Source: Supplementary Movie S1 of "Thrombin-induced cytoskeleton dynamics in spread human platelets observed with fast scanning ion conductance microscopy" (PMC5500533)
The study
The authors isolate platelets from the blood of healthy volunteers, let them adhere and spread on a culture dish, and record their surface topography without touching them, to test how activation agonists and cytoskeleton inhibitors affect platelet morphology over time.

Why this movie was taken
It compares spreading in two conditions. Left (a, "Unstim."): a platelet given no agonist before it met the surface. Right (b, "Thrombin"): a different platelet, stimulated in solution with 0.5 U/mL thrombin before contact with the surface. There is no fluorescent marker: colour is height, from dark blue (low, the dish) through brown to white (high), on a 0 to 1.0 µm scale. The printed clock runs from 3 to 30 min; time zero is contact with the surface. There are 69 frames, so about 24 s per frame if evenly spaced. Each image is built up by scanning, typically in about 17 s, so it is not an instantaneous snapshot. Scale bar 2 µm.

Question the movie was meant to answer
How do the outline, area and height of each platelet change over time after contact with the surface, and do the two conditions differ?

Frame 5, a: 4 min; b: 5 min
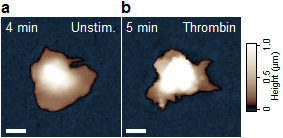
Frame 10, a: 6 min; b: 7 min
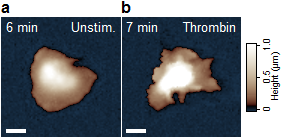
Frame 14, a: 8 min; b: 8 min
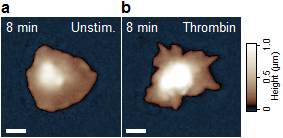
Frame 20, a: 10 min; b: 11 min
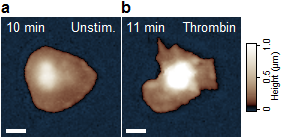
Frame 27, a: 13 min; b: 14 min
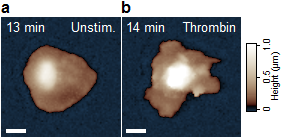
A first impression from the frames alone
Similar final area with very different edge turnover: the thrombin-treated edge never settles. Seen: both platelets end near the same area (measured in the notes as about 37.5 and 38 µm²). The unstimulated edge becomes smooth by 8 min and exchanges 3 to 5% of its area per scan. The thrombin-treated edge keeps swapping lobes, spikes and clefts to the end of its recording, at 16 to 18% per scan. Established: thrombin acts through PAR receptors to drive actin turnover and RhoA/myosin signalling. Inference: thrombin may leave the platelet in a dynamic state where protrusion and retraction are both fast, so final area hides the difference. One cell per condition, so donor or cell variation could also explain it.

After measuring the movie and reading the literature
Thrombin-treated platelet edges keep moving after spreading
Two platelets end up covering nearly the same area, but the one given thrombin keeps pushing out and pulling back its edge while the untreated one goes almost still; this is the main published result of the source paper.

A platelet that has finished spreading need not be at rest. In this movie two platelets, one per condition, reach nearly the same footprint: 38.4 µm² without agonist and 37.4 µm² with thrombin. The untreated edge becomes smooth and exchanges 2.9% of its area per scan, probably near the limit of edge detection. The thrombin-treated edge exchanges 14.5% early and 11.4% late, with gain and loss almost balanced. The contrast persists when images 1 to 15 scans apart are compared.

Some measurements go against the wording. The reader's 16 to 18% is above a typical scan. 'Never settles' is too strong, because thrombin turnover declines (Spearman -0.51 from scan 21), though it ends over three times the untreated level. Two late untreated scans reach about 8%, but they involve visibly ragged frames. The thrombin panel is frozen from frame 64.

One cell per condition cannot settle cause, so I measured nine more cells. All 10 of 10 thrombin-treated platelets have median turnover of 7.5 to 14.5% before inhibitor or fixation, against 2.4 to 2.9% in 2 of 2 untreated recordings. One spread cell rises from 2.4 to 10.1% after thrombin. Formaldehyde cuts turnover to 1.8% in one cell, so imaging does not create it. Cytochalasin D, ciliobrevin D and EHNA each stop it in the one cell shown. Equal area is not general: the S2 cell shrinks after thrombin.

The best explanation is a thrombin-induced state that depends on actin. The receptor is untested: I found no PAR experiment in the paper. A requirement for RhoA/myosin is not supported, since turnover stays high in 2 of 2 cells under blebbistatin or Y-27632 and the authors report no significant effect in seven platelets each. My blebbistatin cell did fall from 12.9 to 9.2%, so a partial role remains open. Donor effects could not be tested.

None of this is new. The paper says that thrombin-treated platelets keep changing shape although area no longer increases. Fig. 1 shows these two platelets, and Supplementary Fig. 1a,b plots area and activity for both. Fig. 3 gives six platelets per agonist, a dose response and thrombin added to spread cells. Fig. 2a maps permanently and temporarily covered ground, and Supplementary Figs 3 to 6 give controls. The nearest other paper I opened, PMC7666582, concerns lamellipodia that sense fibrin(ogen). Only my metric differs from the source, so the finding is correct, already explained, and scores low.

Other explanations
1. Cell or donor variation alone: fits one pair of cells, but 10 of 10 vs 2 of 2 recordings separate, S2 is within one cell, and the authors have n = 6 per agonist. Donor identity per cell was not found, so donor effects could not be tested here. About 3%.
2. Scan artefact or unequal intervals: difference holds at lags 1-15, and fixation lowers turnover to 1.8% in the same imaging. About 1%. Frames 46-47 of the untreated panel are such an artefact.
3. Thrombin only prolongs spreading: area plateaus while turnover continues and turnover starts in an already spread cell (S2). For it: S1b turnover declines, so settling well after 30 min is not excluded; Fig. 1b still shows a changed outline at 36 min. About 3%.
4. Myosin/ROCK needed for retraction: not supported, partial role open.

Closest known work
PMC5500533 (opened, source): same cells, same comparison, same conclusion; the only difference is the metric (height change per time rather than exchanged area). PMC7666582 (passages opened): platelets use Arp2/3-dependent lamellipodia to scan for fibrin(ogen) and migrate; same kind of actin-driven edge, but the passages read address substrate sensing and inflammation, not thrombin-induced edge turnover after spreading. PMC7281675 and PMC12355061 (abstract openings only): platelet spreading on different ligands, and SICM of confined platelets. Left as new: nothing but the metric.

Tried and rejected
Checks: panel crops cut off cells in S2, S4, S5 and S6; rejected and remeasured with full panels and labels removed. Unequal intervals tested by lag matching; repeated frames removed; label joined to mask fixed; ragged untreated frames 46-47 rejected as motion. Donor and PAR tests cannot be run from these files. Four searches found no closer independent report.

